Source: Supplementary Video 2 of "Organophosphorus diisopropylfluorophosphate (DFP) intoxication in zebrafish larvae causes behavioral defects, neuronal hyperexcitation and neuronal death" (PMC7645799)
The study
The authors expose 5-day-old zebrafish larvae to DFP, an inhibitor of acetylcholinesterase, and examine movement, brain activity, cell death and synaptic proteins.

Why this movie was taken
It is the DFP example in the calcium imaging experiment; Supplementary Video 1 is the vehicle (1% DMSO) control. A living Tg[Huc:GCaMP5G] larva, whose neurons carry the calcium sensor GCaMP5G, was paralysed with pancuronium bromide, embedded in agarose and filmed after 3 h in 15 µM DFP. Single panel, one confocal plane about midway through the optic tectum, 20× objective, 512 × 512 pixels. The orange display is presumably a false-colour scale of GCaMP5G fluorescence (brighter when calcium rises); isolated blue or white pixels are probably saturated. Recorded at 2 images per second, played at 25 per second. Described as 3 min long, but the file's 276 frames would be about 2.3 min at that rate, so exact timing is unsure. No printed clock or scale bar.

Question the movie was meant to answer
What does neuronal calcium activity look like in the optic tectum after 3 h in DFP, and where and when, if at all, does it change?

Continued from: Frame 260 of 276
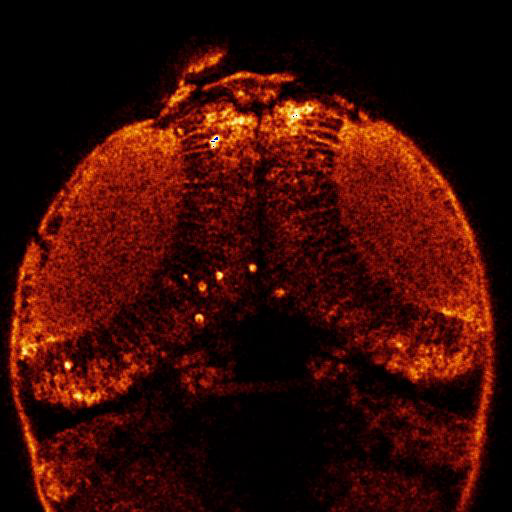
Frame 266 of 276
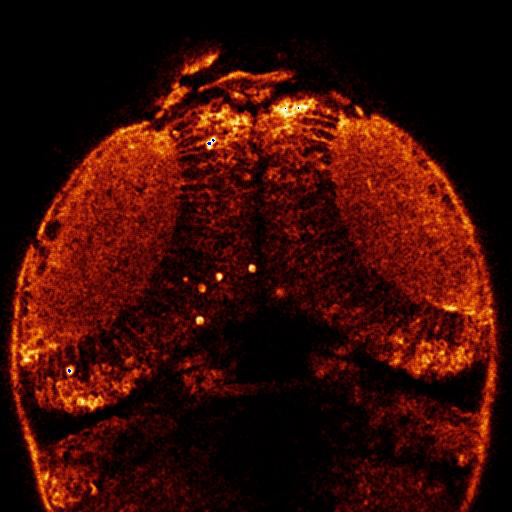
The tectum stays contained for about 3 s after the jerk: neither lobe fires a superficial volley and no wave crosses the periventricular layer, so the movement does not set off a synchronous discharge. It does again precede a local response. The rostral neuropil opposite the persistently bright caudolateral cell rises by about a quarter to a third at 261, is still raised at 262, when tissue is sharp again, and is nearly gone by 263 although the brain stays displaced. A brief calcium transient therefore fits better than a changed plane. This same patch has followed most of the larger jerks, which suggests visual input from the moving scene, or a motor-related signal.

The brain remains unsteady, with detail sharpening and blurring between frames. Unlike after 185, it does not recoil and the rostral tissue stays in view, which makes agarose slippage harder to dismiss for this jerk.

At 265–266 the central neuropil of the same lobe brightens again, by about 30% superficially, and the other neuropil rises about half as much. The sharp tissue favours weak activity in both lobes, though a slight shift in plane may add to it.

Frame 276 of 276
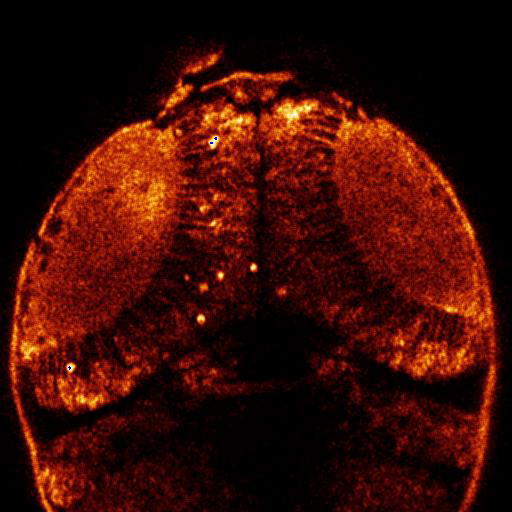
One tectal lobe, on the side of the persistently bright caudolateral cell, now fires a local burst that includes cell bodies. Calcium rises from frame 275 and is still climbing at 276, when the deep rostral neuropil has gained about three-quarters; about twenty soma-sized spots and processes in the adjacent periventricular layer brighten with it. Tissue detail is similarly sharp at 273 without this signal, so focus cannot explain it. A slight movement at 274 comes just before, but similar bursts have occurred without one.

The alignment suggests a group of tectal neurons firing together, with calcium entering their somata and dendrites, as in the opposite lobe near 222 and more weakly in this lobe at 193. The opposite lobe stays low. In untreated larvae, neighbouring tectal neurons also form spontaneous assemblies (PMC6161857), so DFP need not be the cause.

The weak rise at 266 has faded by 268 with tissue still sharp, which favours a brief calcium transient. Small movements continue, blurring cells at 269 and 274. The movie ends before this burst's decay: it shows recurrent brief events, but no sustained seizure-like discharge in this plane.

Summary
In the tectum, retinal axons drive tectal dendrites in the neuropil, while inhibition normally limits recruitment of periventricular neurons. DFP should prolong acetylcholine signalling and favour excitation, yet this tectum rests between brief bursts that end by themselves. Times are nominal.

At 42 s (frame 85) calcium surges in both superficial neuropils within 0.5 s and many periventricular somata brighten in both lobes; the signal halves in about 1 s and is gone by about 94, while two neurons peak later, near 89. A smaller bilateral volley at 124 s (frame 248) shows no clear somatic response and is followed by a local burst at 125 s. Local one-sided bursts occur throughout. Those at 96, 111 and 138 s (frames 193, 222, 276) recruit neighbouring somata; the last is still rising when the movie ends. The brain jerks caudally near 6, 33, 51–60, 81, 92 and 130 s, with smaller movements later.

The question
The movie answers partly. After 3 h in DFP, this plane shows low activity punctuated by local bursts and two synchronous, mainly superficial volleys (frames 85 and 248), the larger with broad somatic recruitment. No travelling wave and no sustained seizure-like discharge appears; frames 139–160 show the quiet state.

The vehicle recording, of the same number of frames, also has local bursts: six clear ones, near frames 74, 164, 172, 182, 224 and 232, some with a few somata. Local bursts alone are therefore not a DFP signature. It has no bilateral volley; its only two-sided rise, near frame 45, is below 10% and coincides with a slight shift. It also lacks the jerks: its position is steady to within about one pixel. Bilateral volleys with wide somatic firing, and the jerks, are what set this DFP larva apart. With one larva each, no pre-exposure state, one plane and separately scaled displays, this is a contrast and not proof of a DFP effect.

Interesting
First, both volleys peak at the same superficial depth on both sides, suggesting shared retinal or central input, but only the larger visibly recruits somata. The pattern is clear; its source is uncertain. Single cholinergic nucleus isthmi neurons can reach both tectal lobes in larvae, mostly in deeper layers, while others end superficially on their own side (PMC6557330). Recording in darkness, removing the eyes, silencing the isthmi and blocking nicotinic receptors would test this.

Second, the brain repeatedly jerks caudally, often returning slowly. After six of nine abrupt steps (frames 12, 67, 117, 162, 185 and 260), the rostral neuropil of one lobe brightens within about 1 s, more often than around randomly chosen frames, and fades while the brain is still displaced. Image motion across the retina or a motor-related signal could drive it; both reach tectum during swimming (PMC10667368). The timing is well supported, the cause is not. Spared acetylcholine may partly overcome pancuronium, but agarose slippage remains possible. Irreversible block with α-bungarotoxin, motor-nerve recording and moving the mount in darkness would separate these.

Third, a few cells, mostly on one side near the caudal midline, stay bright from frame 1 to 276, largely independent of volleys. They could be calcium-overloaded, dying or rich in sensor; the control also has a few steadily bright cells. Persistence is certain; meaning is not. A calcium-insensitive reference fluorophore and a death marker, followed over hours in both groups, would separate these.

